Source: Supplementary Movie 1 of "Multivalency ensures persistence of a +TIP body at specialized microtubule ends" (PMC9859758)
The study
The authors purify three budding yeast proteins, Kar9, Bim1 (related to EB1) and Bik1 (related to CLIP-170), test how they interact in the test tube at different salt and protein concentrations, and study Kar9 mutants in vitro and in living yeast cells.

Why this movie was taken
It is part of the basic in vitro description of wild-type proteins, and other movies show single proteins or pairs. Here all three are mixed in equal amounts. By the methods, the mix is kept at high salt, then diluted to 10 µM of each protein and 220 mM NaCl, pH 7.5, without crowding agent, in a chambered coverglass. There are no cells or microtubules. It is a single panel of greyscale phase contrast, one plane close to the glass, with no fluorescence shown. The printed clock runs from 0 to 120 s over 41 frames, about 3 s apart. There is no scale bar in the end frames. The paper does not say what the bright, white objects are.

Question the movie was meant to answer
What does the three-protein mixture look like at reduced salt, and how does its appearance change, if at all, over two minutes?

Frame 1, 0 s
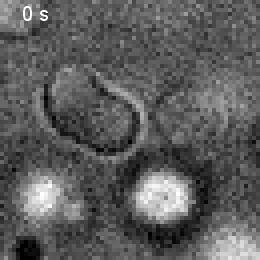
Three purified plus-end proteins, Kar9, Bim1 and Bik1, are mixed here without microtubules, so any structure must come from the proteins' contacts with each other. In yeast, Bim1 tracks growing microtubule ends and recruits Kar9, which links those ends to the myosin Myo2 so that actin-based transport can align the spindle with the bud. Bik1 joins the same network. Bim1 and Bik1 form dimers and Kar9 can self-associate, so each partner offers several binding sites. Diluting the salt strengthens electrostatic contacts and could tip such a network into condensing. The experiment asks whether it does, and whether the product flows like a liquid or stays fixed like an aggregate.

At clock zero the mixture already appears to be demixed: a smooth-edged body, refracting differently from the surrounding solution, lies near the glass. It is elongated with a slight waist, probably two protein droplets caught merging, though one frame cannot exclude a stable irregular shape. If it is liquid, surface tension should round it up; a gel would keep its form. A much fainter outline beside it may be another condensate. The bright rounded objects could be droplets above the focal plane, but their identity is unproven.

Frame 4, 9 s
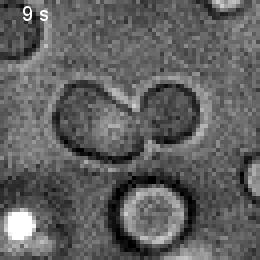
The three-protein condensates are now fusing, which is how a liquid behaves. The faint neighbour noted earlier has come into focus as a round droplet. At 3 s a thin layer of solution still separates it from the elongated body; by 6 s the two touch, and by 9 s the boundary between them has opened into a neck about half the smaller droplet's width. Once that solution drains away, Kar9, Bim1 and Bik1 contacts can probably re-form across the junction, with surface tension widening it. Rigid aggregates could stick together, but would not readily lose their shared boundary.

The elongated body's own waist has become shallower, supporting an earlier merger, but it has not rounded up, so its material probably flows slowly against internal viscosity.

The nearby bright object has sharpened into a dark-rimmed disc, strengthening the idea that bright objects are droplets above focus, probably sinking because they are denser than the solution. More droplets appear around the pair.

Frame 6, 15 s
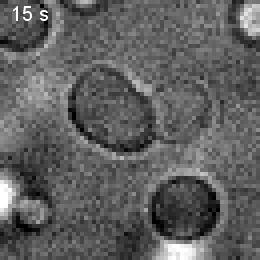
The condensates keep fusing: by 12 s the neck has widened to roughly two-thirds of the smaller droplet's width, as expected if surface tension pulls Kar9–Bim1–Bik1 material into the junction. At 15 s the smaller droplet fades almost to the solution's contrast and the elongated body's edge can be traced across the junction, which taken alone could mean separation. Yet the end-to-end length is unchanged and the two still move together, so the smaller lobe has probably just tipped to another height. Mere overlap is not fully excluded. Fading from dissolution is less likely, since its outline keeps its size.

The elongated body has lost its waist and become a smooth oval, consistent with surface tension slowly pulling a viscous protein liquid toward a sphere.

The ringed object beneath them has changed from a bright-centred disc to a uniformly dark, round droplet resembling its neighbours. This strongly suggests that at least this bright object was a condensate of the same kind entering focus. It also moved farther sideways than the pair, so it is still free in solution.

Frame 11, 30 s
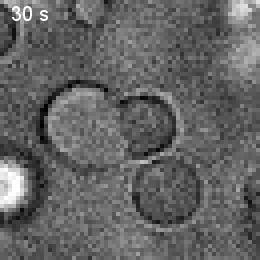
The paired condensates behave as one joined body whose neck keeps widening. From 18 to 27 s a single outline encloses both lobes, and they drift and turn together. The neck grows from about three-quarters to nearly nine-tenths of the smaller lobe's width, and the whole body shortens slightly, though a notch persists. Kar9–Bim1–Bik1 contacts must therefore be breaking and re-forming fast enough for material to fill the junction over tens of seconds, as in a viscous liquid. At 30 s a sharp contrast step returns at the junction; the lobes probably lie at different heights. The larger lobe looks rounder, which fits relaxation but could also reflect tilt.

The separate round droplet has approached and by 27–30 s meets the smaller lobe, with both edges still distinct, so contact need not mean immediate fusion.

A small droplet turned from dark to bright-centred, then greyer within 6 s, linking more bright objects to focus. Because the contrast shifts both ways, my earlier suggestion of steady sinking looks too simple.

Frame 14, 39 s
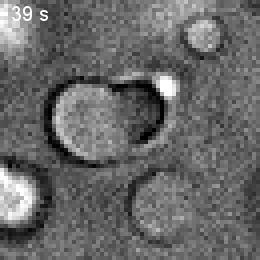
The paired condensates keep coalescing, and this is the clearest rounding so far. At 30 s a deep notch divided the lobes; by 36 s the notch is gone on one side, and at 39 s only a slight dent remains on the other. The body has shortened by roughly a tenth and become egg-shaped, as expected if surface tension is pulling a viscous Kar9–Bim1–Bik1 liquid together while contacts between the proteins keep exchanging. A contrast step still crosses the interior, so the lobes probably differ in height, and some of the shortening could be tilt or one sliding over the other.

The third droplet has moved away intact, leaving a clear gap, so its apparent contact at 30 s was brief or only an overlap.

New small bright objects drift in. One now abuts the smaller lobe, but nothing yet shows that it is merging. Another appears as a dark-rimmed, greyer disc, again droplet-like.

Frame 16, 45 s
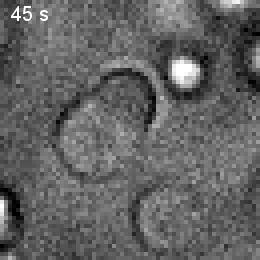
The joined condensate is tumbling as a unit, so its lobes are probably physically connected rather than just overlapping. Its long axis turns by roughly 40°, mostly after 42 s, and the smaller lobe keeps its place at one end. The contrast step inside has softened by 45 s, as expected if the lobes are now nearly level or the interior is continuous, although one flank is too faint to trace.

No further shortening can be resolved in these 6 s, and a shallow dent is visible at 42 s. But the body does not lengthen again as it turns and its lobes come nearly level, so the shortening seen by 39 s was probably real drawing-together of the ends rather than tilt alone. It is still clearly longer than wide at 45 s.

The small bright object stays against the smaller lobe through 42 s without merging, while a small dark-rimmed droplet appears at its outer side. By 45 s a single, larger bright object lies there, off the lobe: the two may have fused, but one could have left or changed focus between frames. The third droplet stays round and separate.

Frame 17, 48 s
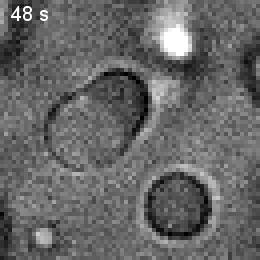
The joined condensate now looks like a single body whose neck has almost filled but which has not yet relaxed to a sphere. The flank that was too faint to trace at 45 s now runs nearly straight from smaller to larger lobe, while the opposite flank keeps a very shallow hollow. A filling neck is what surface tension would produce as Kar9–Bim1–Bik1 contacts rearrange, though part of the improvement is that one flank came into focus. The body is still roughly 1.4–1.5 times as long as wide, so the final rounding is slow. The interior step has become a soft gradient, probably tilt.

The third droplet, half-invisible at 45 s, shows a complete circular rim, so its fading was a focus effect, not dissolution. Its roundness also suggests the joined body's elongation is real.

The bright object has moved farther from the smaller lobe, so their closeness led to no visible fusion. A dimmer patch now lies beside it, so the two small bodies seen near the lobe at 42 s may still be separate.

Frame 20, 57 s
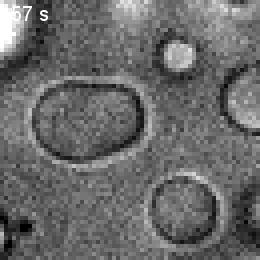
The joined condensate now looks like one continuous body: the interior step has gone, and an unbroken rim encloses both former droplets as the long axis turns by roughly 35° with the smaller lobe still at one end. With the whole outline in focus, this is the most reliable shape so far, and it remains about 1.4–1.5 times as long as wide. Shallow dents are still visible at 51 and 54 s; by 57 s the flanks are flat or convex. The neck is therefore filling faster than the ends draw together, probably because tightly curved regions flow first in a viscous Kar9–Bim1–Bik1 liquid. Partial elasticity remains possible.

A large white object entering beside the pair becomes a grey, dark-rimmed disc within 6 s, and a smaller one greys similarly, further support that these are out-of-focus condensates. The third droplet stays round at nearly constant size, giving no sign of growth or dissolution.

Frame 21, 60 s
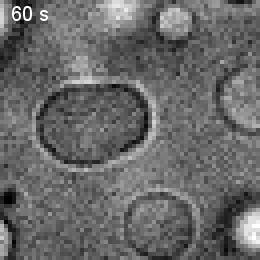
The joined condensate changed little over these 3 s: it stays one continuous body with flat or convex flanks, still about 1.4 times as long as wide. That agrees with the 57 s reading that the neck has filled. Because the body barely turned and its whole rim is in focus, the persistent elongation is hard to blame on tilt. Any remaining rounding is too slow to detect in one interval, as expected for a viscous Kar9–Bim1–Bik1 liquid, though some elasticity could also hold the shape.

The other condensates remain mobile. The third droplet and the small bright-centred one each move about half the third droplet's diameter or more, in different directions, so a single uniform flow cannot explain their motion; thermal motion or local currents probably contribute. The third droplet keeps its size while its rim fades, again suggesting a shift in focus. A faint bright patch now touches the joined body's flank, perhaps a small out-of-focus droplet, with no sign of fusion.

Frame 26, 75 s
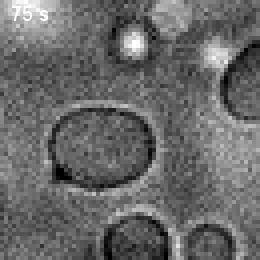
The joined condensate is still relaxing, too slowly to see in one interval but visible over fifteen seconds. Its flanks now bulge outward, the difference between its two ends has almost gone, and its length-to-width ratio falls from about 1.4 to 1.3. With the rim in focus at both ends of the interval, tilt is a weaker explanation, so surface tension is probably still moving Kar9–Bim1–Bik1 material. This weakens the case for elasticity holding the shape, though most of the change came by 69 s.

A second condensate, cut off by the field edge, shows nearly parallel sides at 66 s and a slanting, oblong outline by 72–75 s. It is probably another merged or merging body that has not yet rounded, although its far end is never in view.

A tiny dark body approaches at 69 s, touches by 72 s and at 75 s sits in the rim as a pointed corner. It may be a small condensate wetting the larger one, but overlap or debris is possible.

One white object turns into a ringed disc, then a grey droplet and finally a dark-rimmed one beside the third droplet, the fullest evidence yet that white objects are out-of-focus condensates. The two remain separated by a thin gap.

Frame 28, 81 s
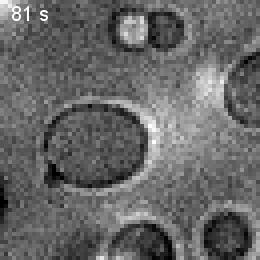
The joined condensate goes on rounding very slowly: its length falls from just under 1.3 to about 1.25 times its width over these 6 s, a change barely above what the outline can resolve. It continues the earlier decline, as expected for surface-tension-driven flow of viscous Kar9–Bim1–Bik1 material.

The body rocks by roughly 15–20° and back, and the tiny dark body at its rim turns with it, keeping its place at the same end. This argues against the chance overlap I left open at 75 s and suggests real attachment. Yet it still protrudes as a corner, so if it is a condensate it has not been absorbed; it could equally be a more solid particle or debris.

Other close encounters do not lead to fusion. The third droplet and its neighbour move apart, both still distinct. Nearby, a bright-centred droplet overlaps a dark-rimmed one at 78 s, then lies beside it at 81 s with both outlines intact, probably after passing at another height. They now appear to touch, with a dark boundary between them, so fusion remains possible but has not been seen.

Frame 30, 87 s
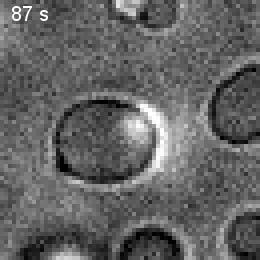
Small condensates keep passing the joined one at other heights without fusing. The bright patch near the large neighbouring droplet at 81 s lies between the two bodies at 84 s, and by 87 s a similar bright spot sits inside the joined body's outline. The rim beside it remains continuous, so this is probably a droplet out of focus above or below, not one being engulfed; an internal pocket of dilute solution is less likely, given how suddenly it appears.

The joined body rocks by roughly 30° and returns. It is still about 1.2–1.3 times as long as wide, with no clear further rounding. The tiny dark body turns with it again, supporting attachment, but now lies nearly flush with the rim instead of protruding. It may be wetting or beginning to merge with the Kar9–Bim1–Bik1 liquid, though a change in viewing angle could look the same.

Of the two droplets touching at 81 s, only one is visible at 84 s; two distinct ones are back at 87 s, so no fusion is evident.

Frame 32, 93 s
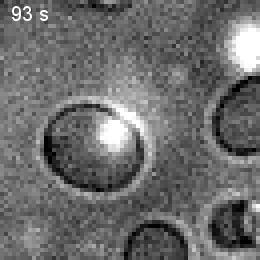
The joined condensate is still keeping its neighbours out, and the bright spot's path shows that it lies at another height. The spot seen inside the outline at 87 s gives way at 90 s to a strong bright cap outside the flank; by 93 s a compact bright spot is inside again. If it is one small droplet, it crossed the edge both ways in 6 s without leaving a lasting gap or dent, which makes engulfment and an internal pocket of solution both unlikely. Two different droplets cannot be excluded.

The body turns by roughly 20–25° and is now about 1.2 times as long as wide. That is in line with its slow decline, although the change within these 6 s is close to the limit of measurement.

The corner made by the tiny dark body is gone. Only a thickened stretch of rim remains, turning with the body. This favours wetting or slow merging with the Kar9–Bim1–Bik1 liquid, though the material is not yet clearly absorbed and viewing angle may contribute.

A white object arrives beside the large neighbouring droplet, whose rim stays intact.

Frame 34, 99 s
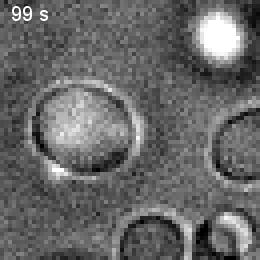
The joined condensate shows no measurable rounding over these 6 s, remaining a little under 1.2 times as long as wide. Any remaining flow of the Kar9–Bim1–Bik1 liquid is too slow to resolve here.

The compact bright spot inside its outline gives way at 96 s to a broad, dim patch plus a smaller spot, and by 99 s to a diffuse glow across the opposite half. This fits one or more small droplets drifting farther out of focus above or below the body. The rim stays essentially continuous, with no sign of engulfment, though internal pockets of solution cannot be excluded.

Another small bright object, just outside the rim at 96 s, lies against it at 99 s without visible merging. The large neighbour and its white companion separate, so their closeness was not fusion. The smaller droplets nearby still overlap with distinct edges.

The darkest rim is now at the opposite end, so the thickening noted at 93 s is weaker evidence that the tiny dark body was wetting or merging.

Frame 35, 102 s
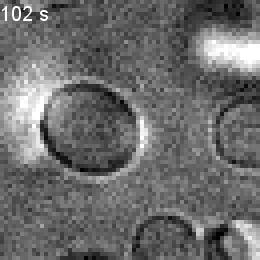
The joined condensate has no internal pocket behind the glow seen at 99 s: that glow has left the interior, which is now nearly uniform grey, and a broad bright haze lies mostly outside one flank. This best fits an out-of-focus droplet sliding past at another height, though the haze could come from a different droplet. The rim stays smooth beside it, so the passage looks like overlap rather than exchange of Kar9–Bim1–Bik1 material.

The body now looks slightly rounder, at roughly 1.1–1.2 times as long as wide. Surface tension would act in that direction, but one frame cannot separate slow relaxation from tilt.

The small bright object that lay against the rim at 99 s is no longer there, and the rim shows no bump; it may have drifted off or out of focus, and absorption was not seen. The white object near the large neighbour now appears as an even bar that runs to the field edge, with no waist in view. It could be one elongated condensate turned side-on or a second droplet lying beside it; the blur and the edge do not allow a choice.

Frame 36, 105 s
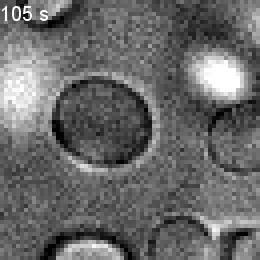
The joined condensate keeps its rounder shape, still about 1.1–1.2 times as long as wide, with its whole rim in focus and a uniform interior. Two similar frames make a passing tilt a weaker explanation for the lower ratio at 102 s, so slow surface-tension-driven relaxation of the Kar9–Bim1–Bik1 liquid probably continues, though no further rounding shows within this interval.

The haze beside its flank has become a compact, rounded patch with a clear gap from the rim. This supports a separate out-of-focus droplet having passed by; no dent or bridge marks any exchange of material.

The elongated white object is now a single compact oval next to the large neighbour, while another bright patch lies farther out. Two droplets moving apart or one elongated condensate turning would both look like this; fusion within 3 s is less likely, and the field edge hides part of the scene. The lower pair of droplets still has distinct boundaries, and dark-rimmed, bright-centred bodies have drifted in, so these condensates remain mobile.

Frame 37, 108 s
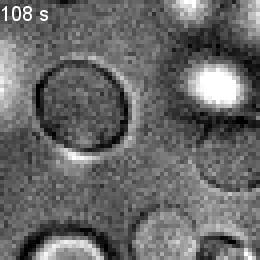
The joined condensate turned and drifted rather than rounding any further. Its long axis swung by roughly 20°, and it moved about a quarter of its width, but it is still about 1.15–1.2 times as long as wide. With the whole rim in focus and the interior uniform, the lower ratio has now lasted three frames. This supports real relaxation of the Kar9–Bim1–Bik1 liquid since the 90s, with the last part too slow to resolve in 3 s.

The hazy droplet beside it and the lower droplets drift in broadly the same direction, while the large neighbour moves another way. A local current probably carries part of the population, on top of thermal motion.

The middle lower droplet has a fainter rim and a brighter interior at similar size, again pointing to a focus shift rather than dissolution. It and its partner keep separate boundaries. The white object still lies against the large neighbour with a dark band between them, so contact or overlap has not led to visible fusion.

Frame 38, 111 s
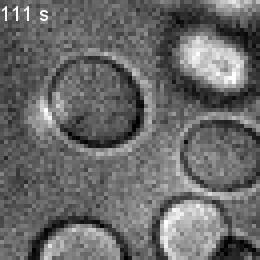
The joined condensate drifts but keeps its nearly round form, about 1.1–1.2 times as long as wide, so this interval adds no measurable relaxation. A small bright patch now straddles its rim on the flank away from the large neighbour, without a dent; at 108 s a similar patch lay farther round the rim. Like the earlier spots, it is probably an out-of-focus droplet at another height, though attachment is possible.

The white object has come closer to focus and greyed, showing one elongated outline about 1.5 times as long as wide, with brighter regions toward both ends; at 108 s it was a shorter oval. A relaxing droplet would not lengthen, so it has probably turned more side-on or simply become sharper. It may be two Kar9–Bim1–Bik1 droplets that have merged but not yet rounded, though overlap remains possible. The large neighbour's rim is now traceable wherever it lies in view, with a clear gap from this object, so their apparent contact at 108 s was not fusion.

The middle lower droplet has moved close to that neighbour and brightened inside. Their edges remain distinct.

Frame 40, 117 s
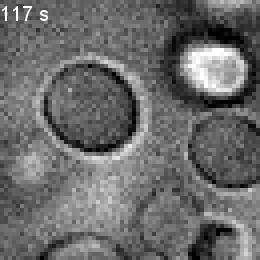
The white object is probably one elongated condensate tumbling, rather than one visibly rounding. A single dark rim surrounds it throughout; it is clearly elongated at 114 s, about 1.6 times as long as wide, and egg-shaped at 117 s, about 1.3 times. Surface tension acting on a merged Kar9–Bim1–Bik1 liquid would shorten it, but the older joined condensate needed about 30 s for a similar change, and this object turned meanwhile and is still out of focus. Tilt therefore explains most of the change better, and two overlapping droplets remain possible.

The older joined condensate keeps its full rim and uniform interior at roughly 1.1 times as long as wide, with no clear further rounding. The bright patch on its rim separated by 114 s and drifted on, leaving no dent, so the attachment I left open at 111 s now looks unlikely.

The middle lower droplet moved away from the large neighbour and faded to a faint outline of similar size, indicating a focus shift rather than dissolution. Their closeness produced no fusion.

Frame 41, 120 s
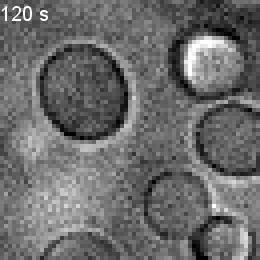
The white object now looks like a single, nearly round condensate, with one dark rim and no inner boundary as it greys toward focus. Its length-to-width ratio falls from about 1.3 to nearly 1 in 3 s. The short axis appears to widen while the long axis barely shrinks, so its outline does not change as a droplet of fixed volume should when it rounds. It also looked shorter, then longer, then shorter again over the preceding seconds. Changing focus and turning therefore explain most of this better than Kar9–Bim1–Bik1 flow, and it is not a second clear case of relaxation.

The older condensate turns and drifts but stays about 1.1–1.15 times as long as wide. The middle lower droplet regains its full rim at similar size, confirming that its fading was a focus shift. It now meets its bright-centred partner without visible fusion.

Over two minutes, then, the mixture behaves as mobile, slowly relaxing viscous droplets. One pair coalesces and rounds convincingly, while most other encounters here produced no fusion.

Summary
Kar9, Bim1 and Bik1 have multiple binding sites. Lowering the salt probably strengthens their contacts, so the mixture separates into protein-dense droplets without microtubules. Demixing was already present at 0 s, so its onset was not recorded. Other work names Bik1, which condenses alone at reduced salt, as the key driver of condensation in this trio (PMC11782662).

An elongated body and a round neighbour touched by 6 s and opened a neck by 9 s. The neck widened from about half the smaller lobe's width at 9 s to nearly nine-tenths by 27 s, while the pair drifted and turned together, and it had filled by 57 s. The length-to-width ratio then fell smoothly from about 1.45 at 51–57 s to 1.3 at 75 s, 1.2 at 93 s and 1.1–1.15 by 120 s. This decline fits relaxation toward a sphere with a time constant of about 50 s. Tilt affected single frames, but the long trend fits surface tension rounding a viscous liquid.

Other droplets tumbled, drifted and changed focus at nearly constant size, and most encounters ended without fusion. A white object seemed to round at 114–120 s, but it had lengthened just before, so turning and focus explain it better. Another large body at the field edge was oblong at 66–96 s, perhaps also a merged pair. Several white objects became grey, dark-rimmed discs, so they were probably droplets out of focus.

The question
At 10 µM of each protein and 220 mM salt, the mixture forms many smooth, mostly round, mobile condensates. Over two minutes they move, and one pair very probably coalesces and slowly rounds, as a viscous liquid would. The movie answers the appearance question clearly (0, 45, 81, 102 and 120 s) and the change question partly. Fusion rests on one pair (3–27, 36–57, 75 and 102–120 s), seen in a single plane with focus and tilt changing. The movie cannot show when droplets formed, whether each contains all three proteins, or how fast molecules exchange. The paper's companion movies show that all three are not required for droplets: Bik1 alone and each Kar9 pair also form smooth bodies, while Kar9 alone gives an irregular precipitate that keeps its shape.

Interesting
1. The neck filled in under a minute, but rounding took about another. The steady decline toward a ratio of 1 argues against elasticity holding the shape; high viscosity or low surface tension is more likely. In the companion movies, a Bik1-only pair became nearly round in about 20 s, whereas a Kar9–Bik1 pair was still oval after three minutes and a lobed Kar9–Bim1 body took more than three minutes to become compact. Kar9 may therefore slow the flow, but these are single examples without a printed scale. Fusion time against droplet size, plus FRAP and Kar9 mutants, would test this.

2. Many close encounters did not fuse (81–87 and 108–120 s). Surface charge or slow drainage of the solution between droplets could delay fusion, but some droplets merely passed at different heights. I am moderately sure of the non-fusion and unsure of a barrier. Rapid 3D imaging and pushing droplets together with optical tweezers at several salt concentrations could test it.

3. A tiny dark body attached to the joined condensate's rim (72–75 s), turned with it and lost its corner by 93 s. It could be a small condensate wetting in, a solid particle or debris. Attachment is likely; absorption is uncertain. Separately labelled proteins would show its composition and whether it mixes.

